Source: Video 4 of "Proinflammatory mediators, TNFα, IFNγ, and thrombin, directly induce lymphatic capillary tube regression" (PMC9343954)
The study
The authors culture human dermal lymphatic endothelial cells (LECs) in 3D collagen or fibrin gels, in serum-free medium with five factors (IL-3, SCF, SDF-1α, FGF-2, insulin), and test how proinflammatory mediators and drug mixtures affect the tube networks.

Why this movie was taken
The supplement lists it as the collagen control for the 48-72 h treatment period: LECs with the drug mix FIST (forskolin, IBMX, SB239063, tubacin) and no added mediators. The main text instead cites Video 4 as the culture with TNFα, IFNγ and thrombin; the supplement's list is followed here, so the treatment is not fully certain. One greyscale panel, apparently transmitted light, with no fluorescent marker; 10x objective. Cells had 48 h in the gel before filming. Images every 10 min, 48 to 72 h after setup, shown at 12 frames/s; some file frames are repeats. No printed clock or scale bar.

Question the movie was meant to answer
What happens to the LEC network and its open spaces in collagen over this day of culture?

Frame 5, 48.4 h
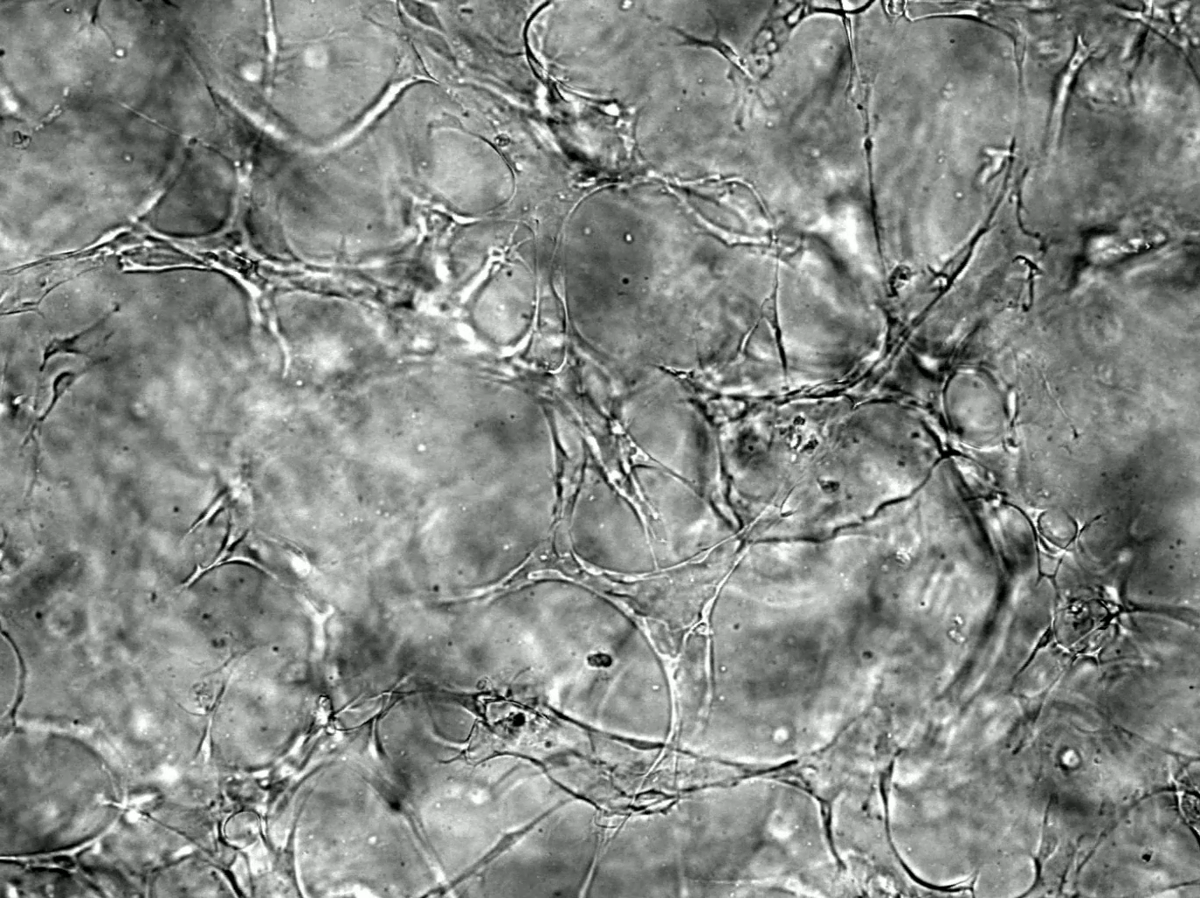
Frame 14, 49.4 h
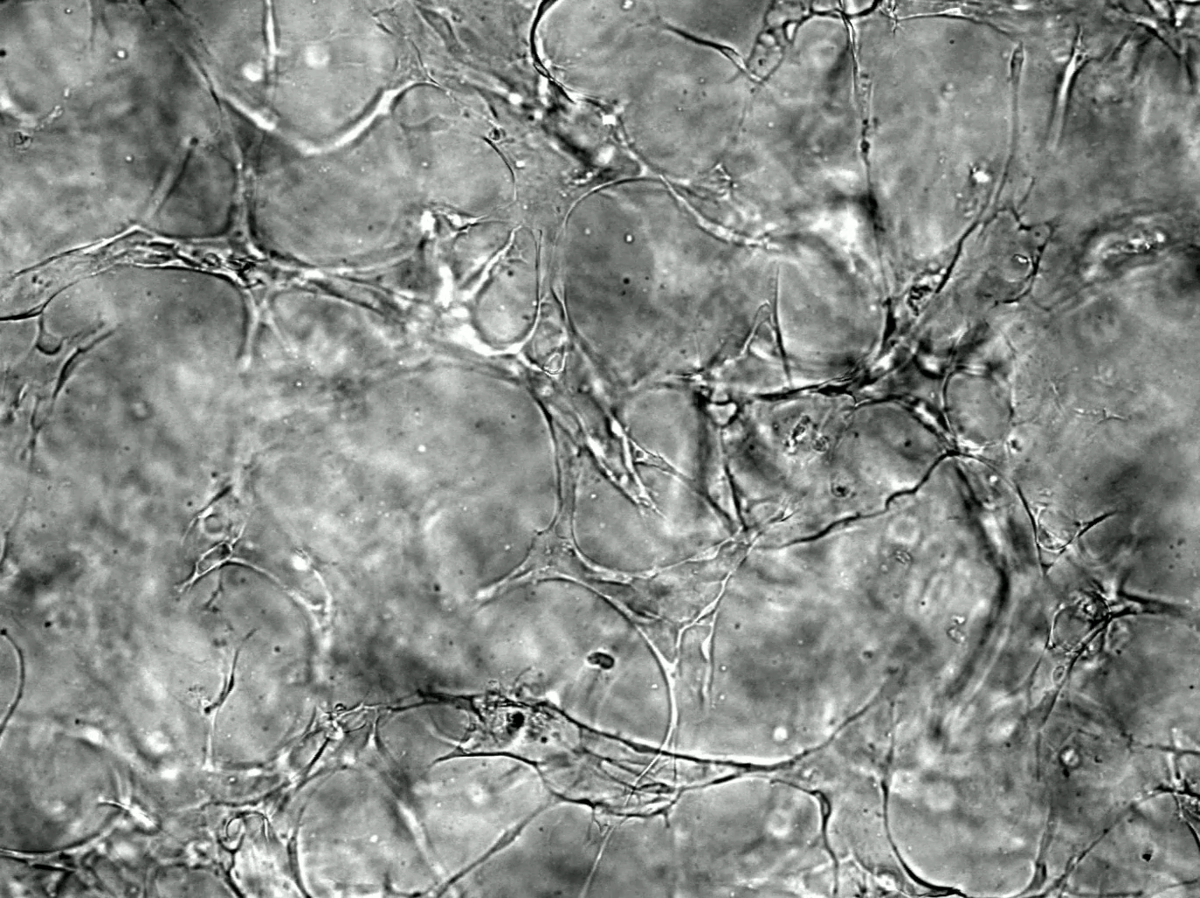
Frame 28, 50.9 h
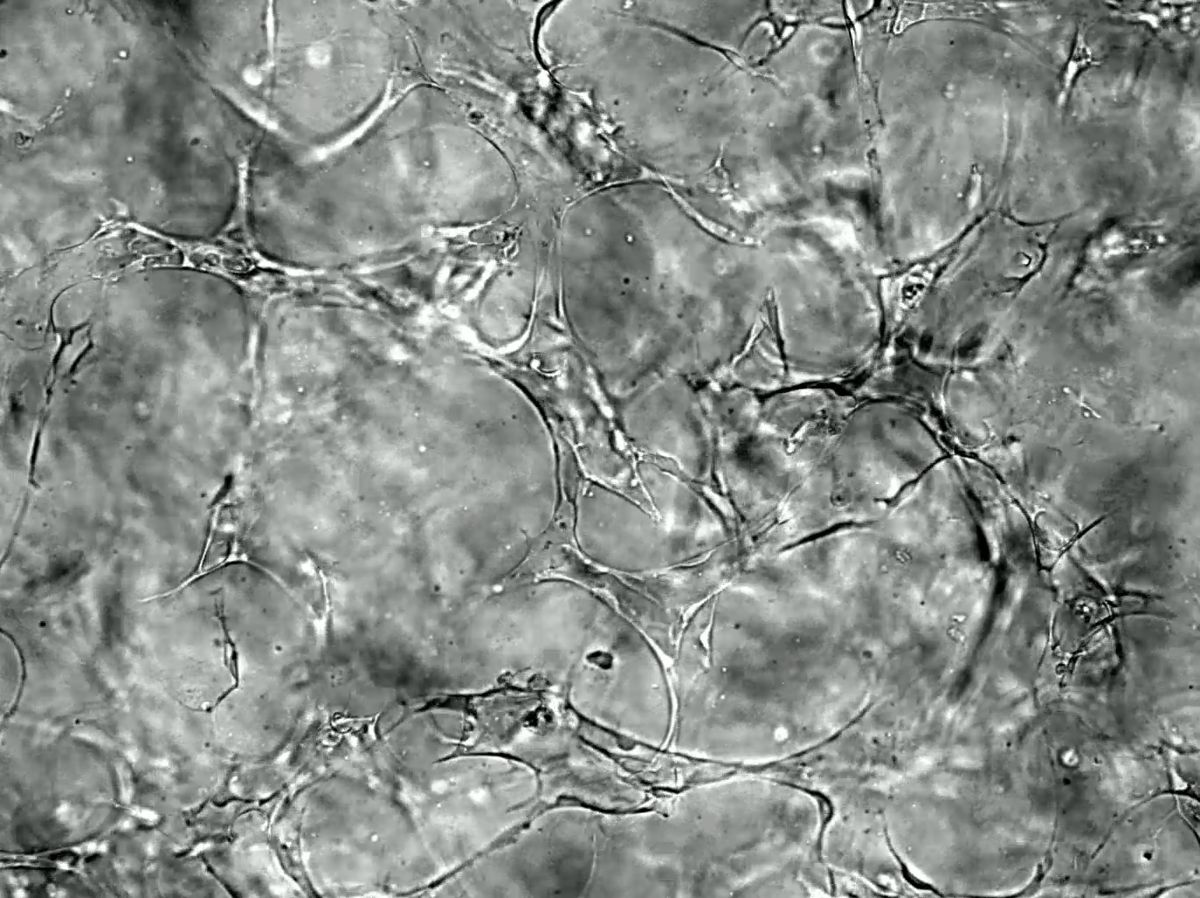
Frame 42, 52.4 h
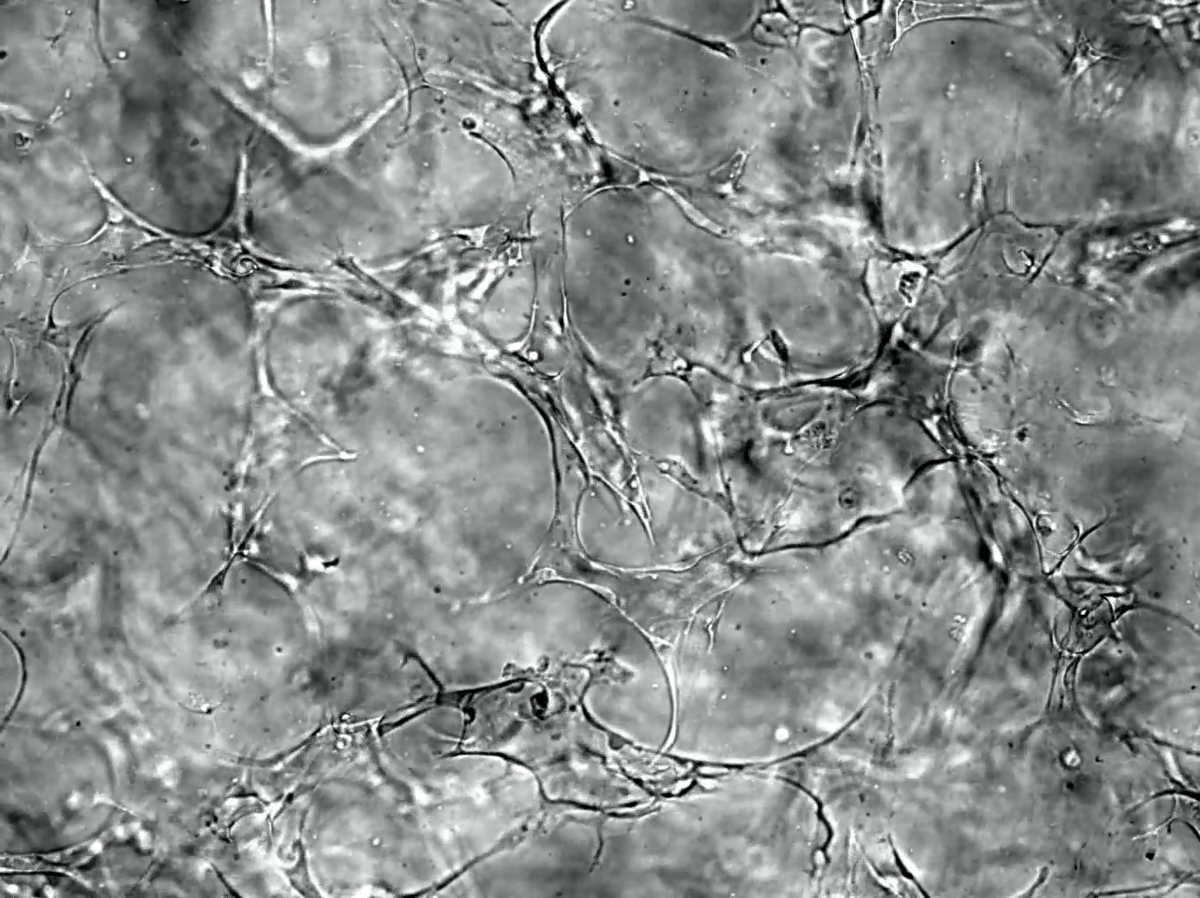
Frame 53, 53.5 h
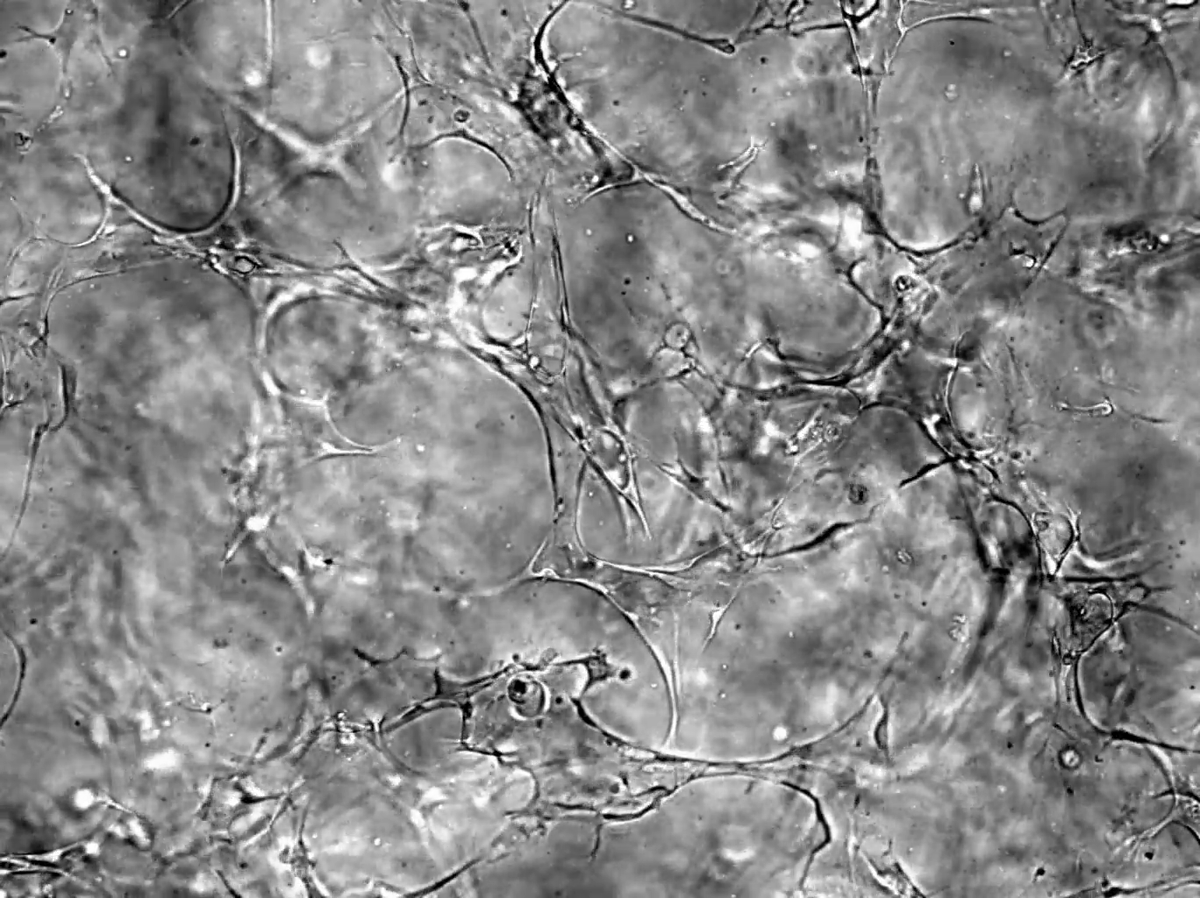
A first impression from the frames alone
A small granular round body slowly crosses an apparently open space and seems to reach the right-hand cord. Seen: one round granular body lies in the middle of this space from about 48.4 h. It shifts slightly toward the central cord at about 54-57 h, pauses, then moves mainly toward the right-hand cord from about 62 to 67 h. By about 68.9 h a similar body sits on that cord's wall. No process visibly pulls it in the sampled frames. Fine specks in neighbouring spaces stay fixed, so stage drift does not explain the path. The notes did not follow this body. Inference: it may be a rounded LEC or apoptotic body that crawls, is carried by a process at another depth, or moves with fluid or matrix. Free fluid should give jitter or settling, while locked gel should give almost no movement. Slow, intermittent travel toward a cord could be capture of a dying cell. The identity link between 67.1 and 68.9 h is the weakest step.

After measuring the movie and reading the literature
Granular body drifts slowly into a lymphatic cord
One granular body about the size of a cell, lying in an apparently empty pocket of a lymphatic-cell network, shifts in bursts for 19 hours and reaches a neighbouring cord, but the movie does not show what it is or what moves it.

Seen first: 1 body, in 1 movie, travels across an open pocket of a lymphatic endothelial network and reaches the right-hand cord. It is one continuous object from frame 5 to 187, moves about 115 px net in bursts, and its frame-to-frame movement is far above that of a fixed granular body measured the same way (MSD 8.2 against 0.1 px2). Stage drift is under 1 px. The first reader's observation stands.

Not seen: what it is and what moves it. The movie has one plane and no marker, so death, a carrying cell and engulfment cannot be tested here. Several measurements also went against my first reading. Without hand anchors the motion is only weakly directed: step correlation passes the shuffle limit at lags 1 and 2 only, and the centroid track scales almost like random motion at short lags. The body follows the process below it early (velocity correlation 0.67 in frames 5-65) but not later (-0.06 and 0.25), when most rightward travel happens.

The pocket itself looks more fluid than the gel just below: small dark specks there stay in place for ten minutes in 32-43% of cases against 80-90%, though gel areas vary. A body in such a pocket, nudged by thin or out-of-plane cell surfaces and joined to the cord on contact, is my best guess at about 45%. A crawling rounded cell and slow hindered drift are each about 20%.

At 67.0-67.8 h it touches and overlaps the cord and then looks small; a bright body appears there and ends on the wall of the next opening. Arrival is firm, identity of the bright body is not.

Repeats: none verified in 4 other movies. In Video 2 processes touch a speck, but it is still outside the tube at frame 157, which corrects my reading of a check. In fibrin control Video 10, 6 well-tracked bodies moved only 5-18 px and none reached a cord. In this movie, one further dark body joins a cord tip after a process reaches it.

The paper reports lumen area and regression, and Figs 1, 2, 5 and 7 show fixed endpoints or a scheme. Uptake of dead cells by lymphatic endothelium is known. What remains new is a single, unlabelled example in a 3D dermal LEC network: real, small, and of unproven cause.

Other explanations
1. Living rounded LEC crawling by itself, ~20%. For: cell size, slight persistence, depth change. Against: no protrusions seen, granular ring look, small after contact.
2. Hindered diffusion, settling or fluid drift in the pocket, ~20%. For: near-random step statistics, mobile specks. Against: steps of ~2-3 px per frame are several-fold below free diffusion of a 17 um sphere (~10 um rms per 10 min, calculated), though a wall or thick fluid would slow it; step correlation at lags 1-2.
3. Nucleus or vacuole within a thin spread cell, ~10%. For: ring with grains; a grain in a ring vacuole is carried in a nearby cord. Against: turns strongly dark and separate at frames 183-186.
4. Gel pulling, ~4%. For: early co-movement with the process. Against: fixed specks below; no fixed marks within the pocket, so not excluded there.
5. Stage drift, focus artefact or two bodies before frame 187, ~1%.

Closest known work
Nearest opened: PMC11840724, leptomeningeal lymphatic endothelial cells adhere to and engulf apoptotic erythrocytes and take up 6 um beads, with time-lapse. Same: lymphatic endothelium taking up dead cells. Differs: small added cargo, marked uptake, no 3D dermal network. Left as new: one unlabelled cell-sized body crossing a pocket in a 3D dermal LEC network and reaching a cord, with uptake unproven.
PMC11959998 (opened): review of endothelial cells as non-professional phagocytes, citing liver and angiogenic endothelial uptake of apoptotic material (cited papers not opened).
PMC9343954 (source, opened): same culture, not mentioned. Searches on collagen tunnels and engulfment during tube formation found nothing closer.

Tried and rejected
My first claim that V2 repeats the capture: withdrawn after the dense view. Strongly persistent, superdiffusive motion: weakened by the anchor-free test and centroid track. Carriage by the process below over the whole path: not supported after frame 65. Free template tracking slipped off the body and off two beads. The static control of a check was re-templated at a fixed spot, so it is replaced by a check. A pocket-texture test included the body's own path, replaced by speck persistence. The multi-movie scan gave no output once and then mainly followed processes; its counts are not used.

